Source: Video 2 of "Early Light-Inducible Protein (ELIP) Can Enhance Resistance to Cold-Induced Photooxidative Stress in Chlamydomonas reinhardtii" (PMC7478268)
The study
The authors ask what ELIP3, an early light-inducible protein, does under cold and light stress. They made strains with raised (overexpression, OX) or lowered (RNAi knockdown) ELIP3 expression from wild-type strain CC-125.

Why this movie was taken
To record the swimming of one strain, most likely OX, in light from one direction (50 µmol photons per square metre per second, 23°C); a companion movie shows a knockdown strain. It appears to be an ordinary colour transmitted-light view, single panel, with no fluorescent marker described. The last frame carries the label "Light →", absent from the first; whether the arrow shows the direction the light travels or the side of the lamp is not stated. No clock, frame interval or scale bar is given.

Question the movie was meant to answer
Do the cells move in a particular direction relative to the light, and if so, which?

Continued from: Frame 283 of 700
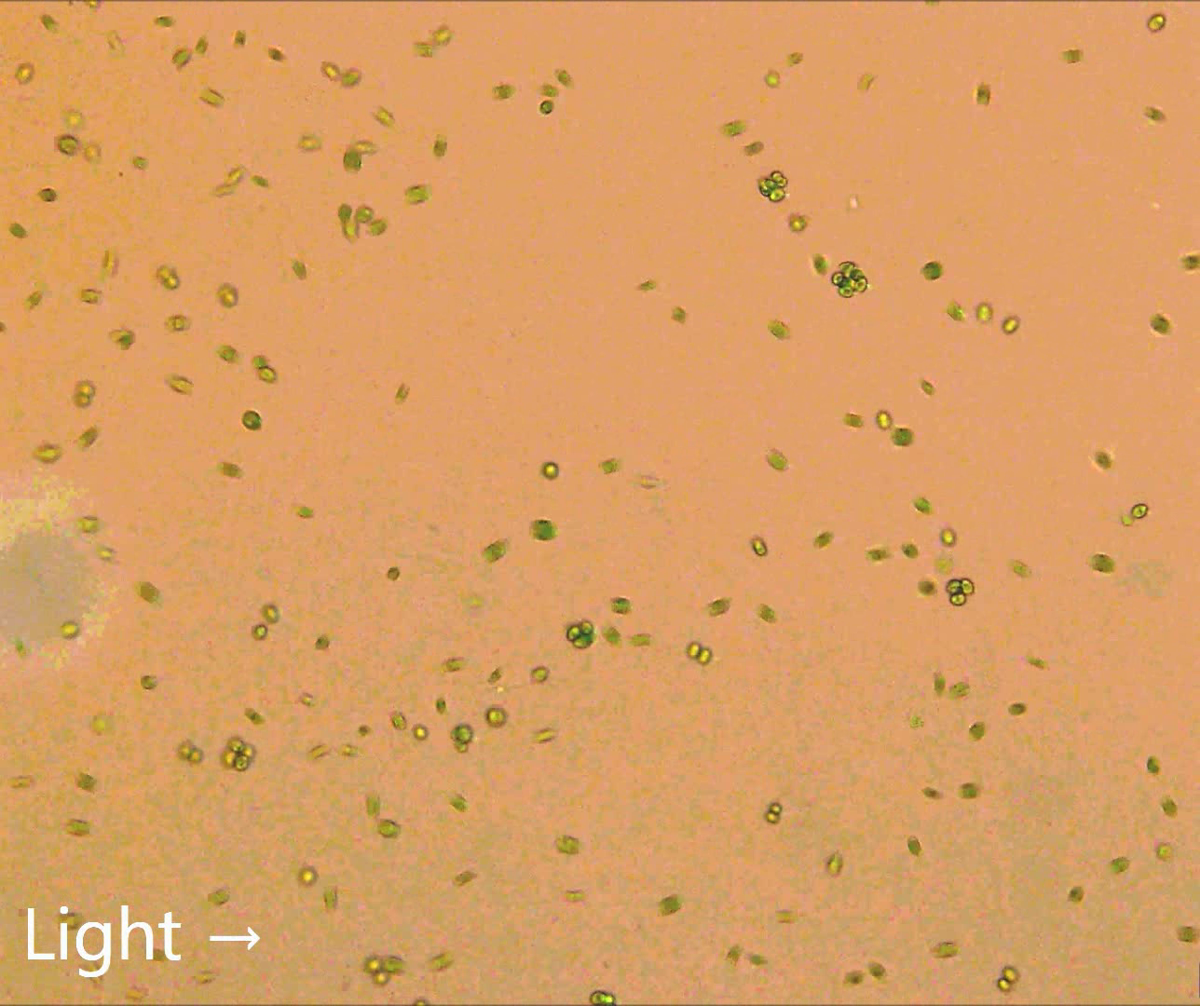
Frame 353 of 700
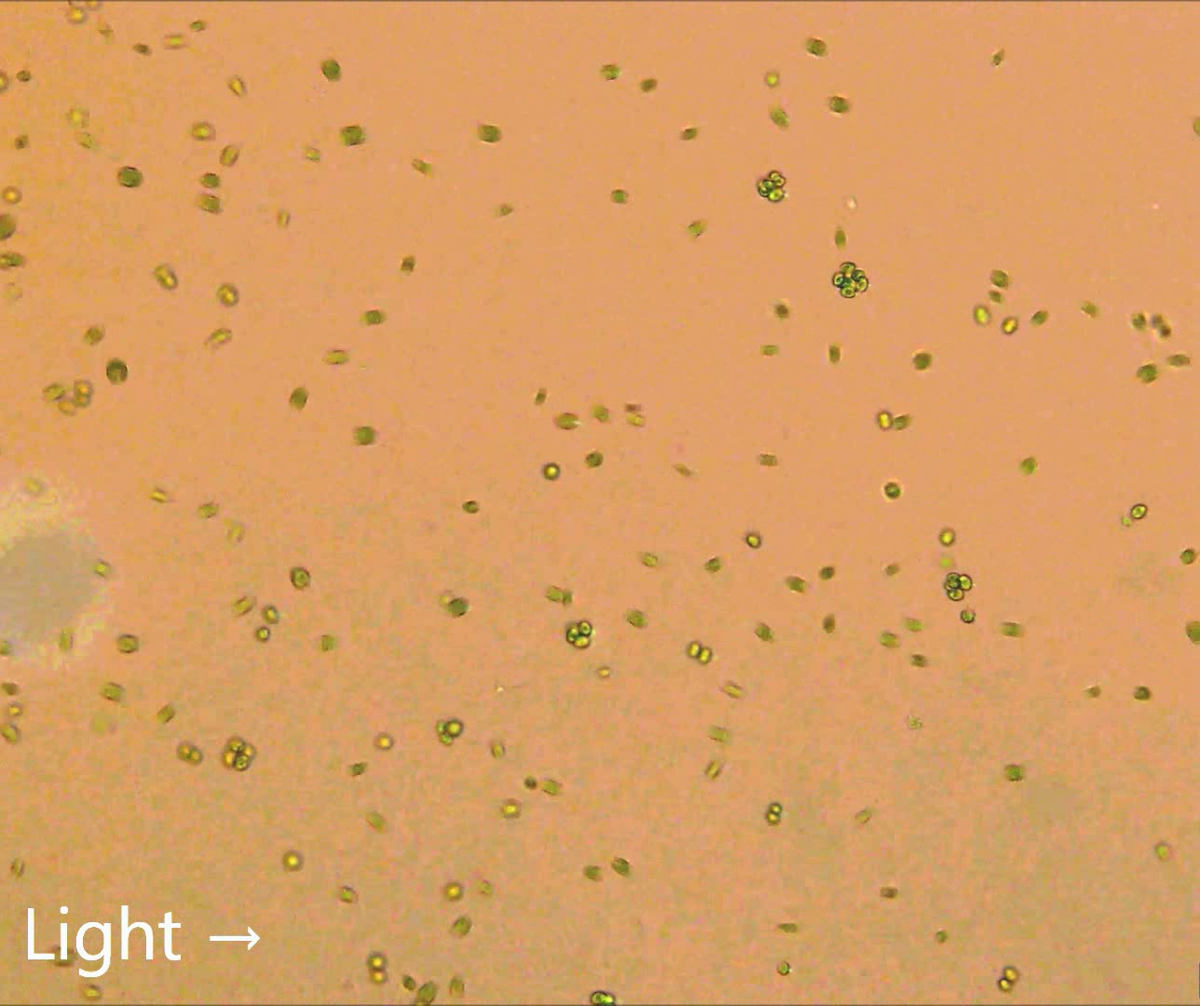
The swimmers keep their tailward heading, so the response is sustained and not a brief reaction to the lamp switching on. Of 202 followed path segments, 137 run tailward, 55 mostly across the axis and 10 headward. A large cell continues from mid-field toward the tail side on a gently curving path, in line with most of its neighbours.

Dissent exists but is rare. One large cell enters from the tail edge in the later part of the interval and swims mainly across the axis, edging headward. Such cells show that the tailward heading is not forced on everything in the water, which argues for steering over flow; most settled pairs and groups hold their places as well, apart from one group of four that turns slightly.

Propulsion is unimpaired, with swimming speed the same as before the lamp. Free cells continue to thin out, most on the head side and in the middle of the field. That pattern fits a population moving away from the head side, with fewer cells left to replace those that leave.

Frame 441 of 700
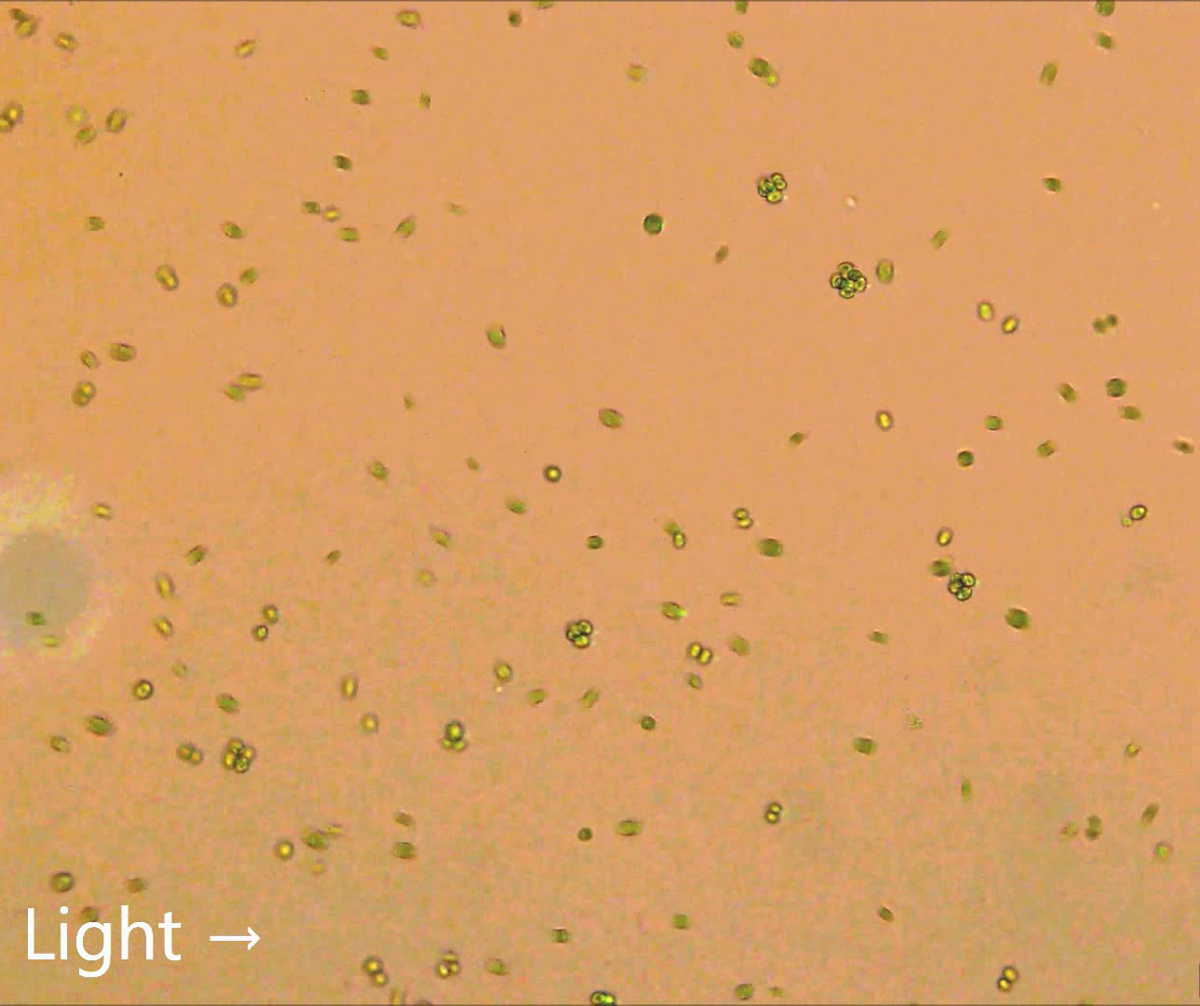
The swimmers go on heading toward the arrow's tail side: of 226 followed path segments, 164 run tailward, 55 mostly across the axis and only 7 headward. The large cell that had edged headward near the tail edge bends back and swims out tailward, so at least one dissenter comes into line within the interval, probably through its own eyespot steering.

Despite this strong alignment, no crowd builds up. Free cells become clearly sparser through the whole field, while the tail third remains the most populated. An open field lets aligned cells leave on one side, and fewer now arrive from the other, so thinning is what a population moving through would give. Loss out of the focal plane could add to it.

Three well-outlined single or paired cells creep almost in parallel, mainly across the axis and slightly tailward. A faint local current may be moving these loosely settled cells. It is dozens of times slower than swimming, so it cannot produce the shared heading, and most attached groups stay put.

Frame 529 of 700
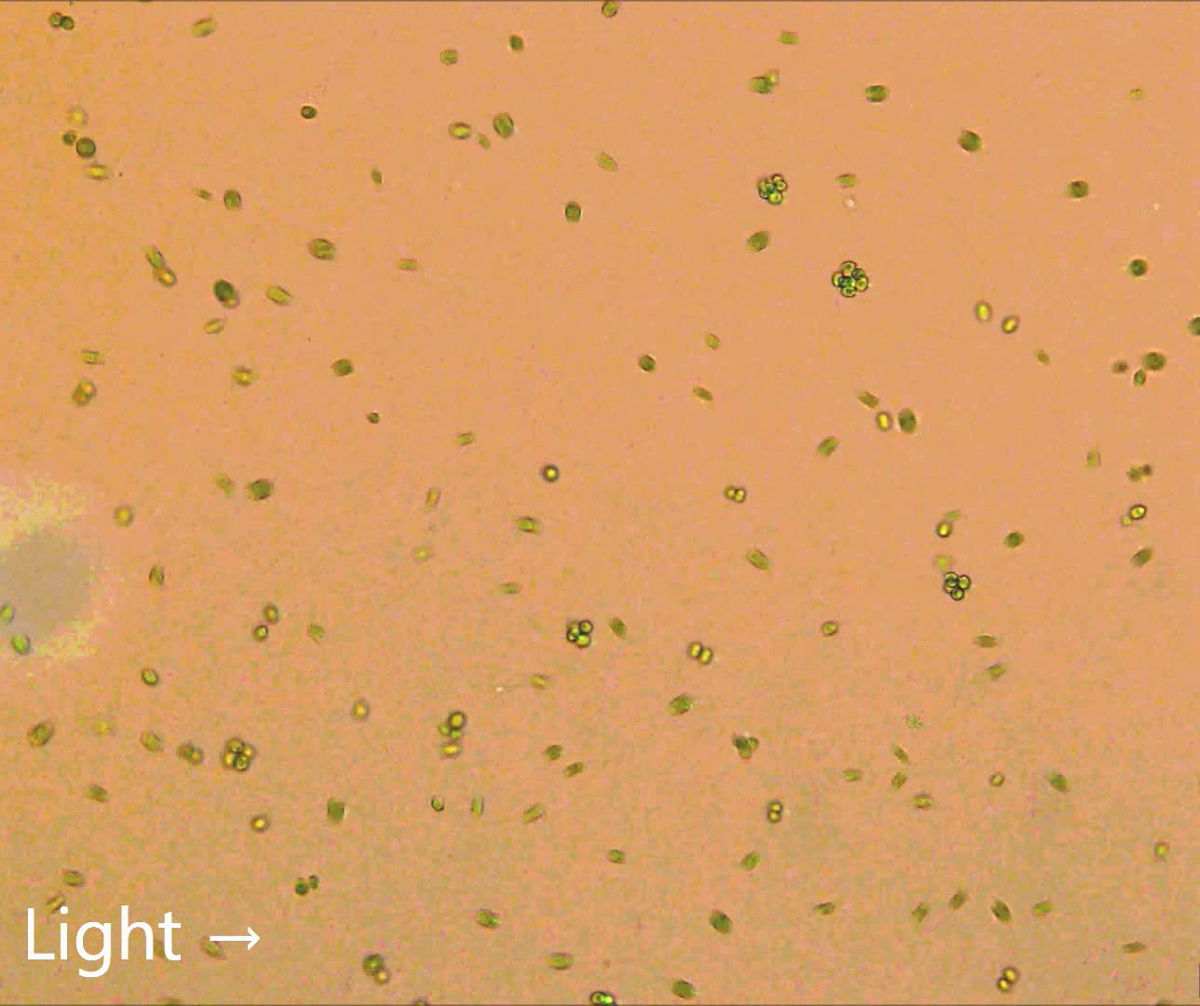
The swimmers still head toward the arrow's tail side, with 121 of 179 followed path segments tailward, 45 mostly across the axis and 13 headward. A large cell crosses from mid-field toward the tail edge, and two more do the same later, but they now simply represent the majority. Large and medium cells are equally well aligned here; the smallest are somewhat looser.

The persistence matters biologically. Phototactic sign in this species can change with light exposure and redox state, yet nothing here suggests a reversal: the eyespot signal probably keeps the same effect on the two flagella in most cells. The headward minority is slightly larger than before, which may be chance.

The number of free cells holds about level through the interval. Traffic past any line is still strongly one-way, though lighter than soon after the lamp came on, as expected if the supply from the head side is running down. Settled groups stay put, apart from a four-cell group that turns and a pair that creeps, so flow is not carrying the swimmers.

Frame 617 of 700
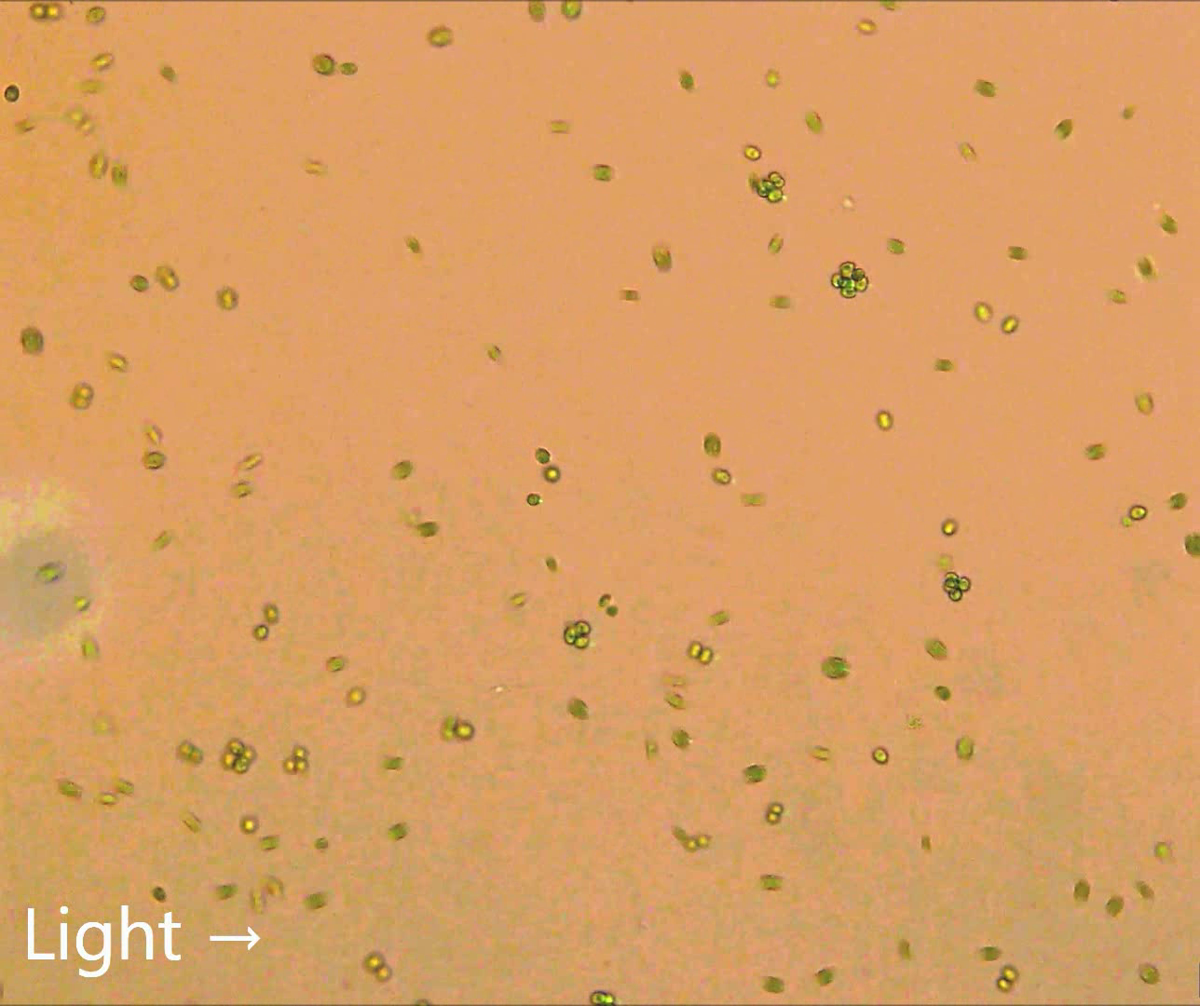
The swimmers maintain the tailward heading at much the same strength: of 180 followed path segments, 118 run tailward, 51 mostly across the axis and 11 headward. A large cell that appears on the head side partway through swims tailward on a steady, slightly oblique course, passing a settled group of four and crossing about a quarter of the field.

The population has therefore settled into a steady state, in which eyespot steering keeps most paths within about 45 degrees of the light axis without tightening them further. Occasional cells run across the axis, including a large one near the tail edge, so the heading is a strong tendency and not a rule. Swimming speed remains the same as before the lamp.

Cell numbers change little, since arrivals on the head side roughly balance departures on the tail side. Most settled groups hold still, which makes a current an unlikely cause. The sign of the response still depends on what the arrow means.

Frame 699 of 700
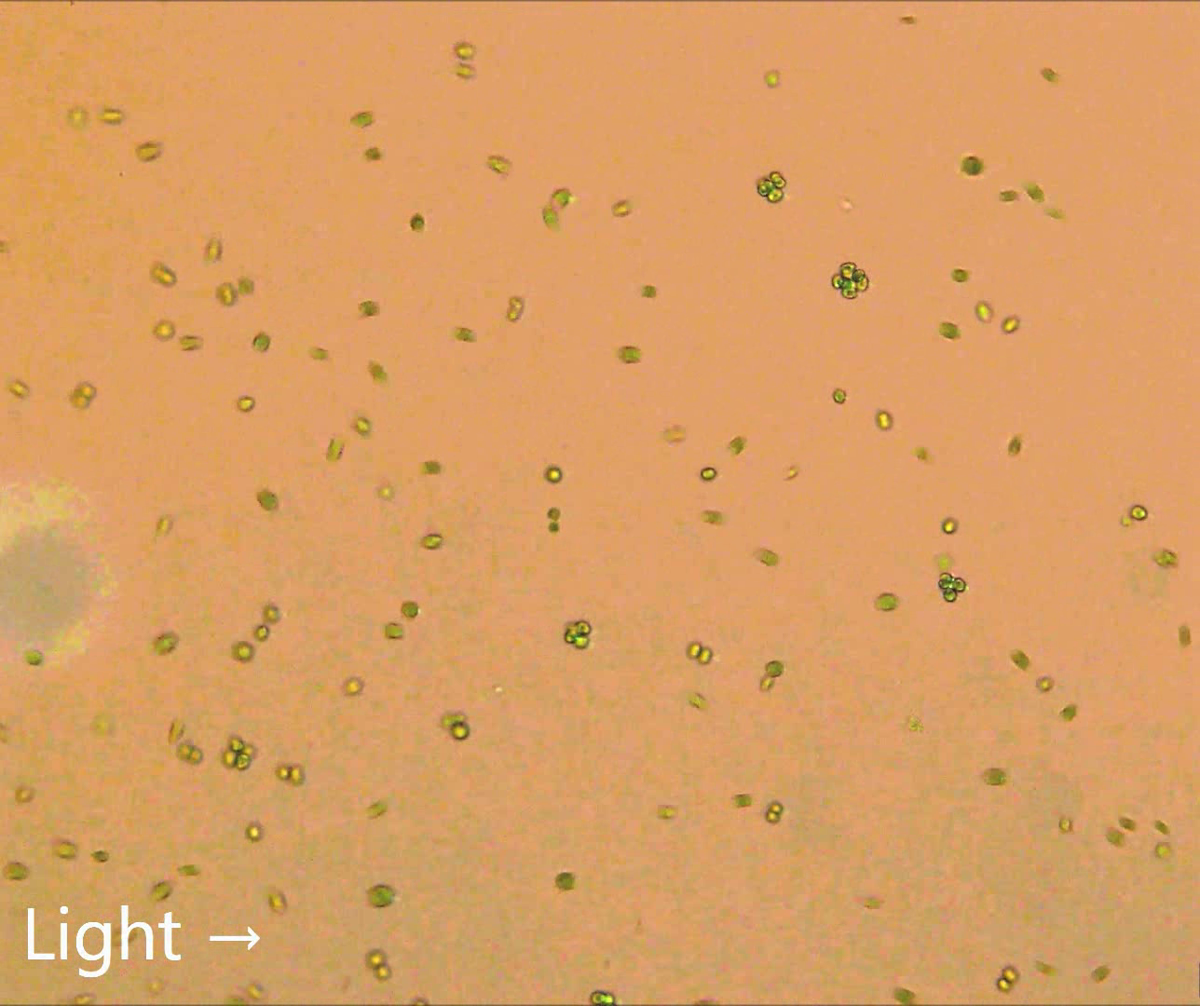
The swimmers keep the tailward heading to the end, though slightly loosened: 107 of 175 followed path segments run tailward, 50 mostly across the axis and 18 headward. The headward share is about a tenth, higher than soon after the turn but far below the quarter expected of random swimming. One large cell continues tailward past a settled group of four, and others run obliquely tailward from the head side and mid-field.

The slight loosening may be chance in a thinned population, or the first sign of cells adapting to steady light; the movie stops too soon to tell. Speed is unchanged, and settled groups hold their places, so steering and not flow remains the best explanation.

The movie therefore supports strong, sustained phototaxis of one sign across most of this strain: toward the lamp if the arrow shows light travel, away from it if it points to the lamp. Linking the sign to ELIP3 requires comparison with the knockdown and wild type.

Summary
Chlamydomonas swims by beating two flagella while its body rolls, which lets the side-mounted eyespot scan for light. In other work, channelrhodopsin signals then unbalance the flagella and turn the cell. In frames 1–55 this population was motile and close to randomly oriented; in frames 55–120 it leaned mildly toward the arrow's head side. The label appeared at frame 115, and a jump in shading at about frame 121 probably marks the lamp. Followed cells slowed by about 8% for a dozen frames and then recovered. Between about frames 140 and 180 the cells turned, and from frame 177 to the end about two-thirds of path segments ran within 45 degrees of the arrow's tail direction, with only 3–10% running headward. Speed hardly changed and most settled groups stayed in place, so steering and not bulk flow explains the heading. Free cells thinned by about 40% and no crowd built up, because aligned cells pass through an open field. Real times are unknown. If the cells swim at 75–100 µm/s, as others report, one body length per two frames puts the turn a few seconds after the lamp.

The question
Yes. Most cells swim toward the arrow's tail side, steadily from about frame 177. If the arrow shows the direction of light travel they approach the lamp (positive phototaxis); if it points to the lamp they avoid it. The companion movie carries the same label and its cells end up going the opposite way, strongly headward, after a slower turn. So if the arrow means the same in both, the two strains take opposite signs. Reactive oxygen favours positive phototaxis and its scavengers favour negative (PMC8309459), so a shift in redox state is a possible route from ELIP3 to the sign, but nothing here measures it. Strain identity is only probable; wild type, several lines per genotype and a lamp moved to the other side are still needed.

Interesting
First, the cells leaned headward before the lamp, about two to one in frames 55–120, and then reversed. They may answer uneven viewing light or another cue. Headward cells were no faster than tailward ones, which argues against a current. Confidence in the lean is moderate, in its cause low; repeat under red viewing light with the chamber rotated.

Second, free cells thin mainly after frame 223, from about 130 to 80 in view, while one-way traffic across the field also falls. The likeliest reading is that the head side is being emptied, with some loss out of focus possible. Confidence in the thinning is high, in the cause moderate; image the whole chamber to see where cells gather.

Third, large cells were less aligned than smaller ones in frames 177–223 but caught up later. Cells near division may steer more slowly, or size may simply affect turning. Confidence is low; compare synchronized cultures at a higher frame rate.

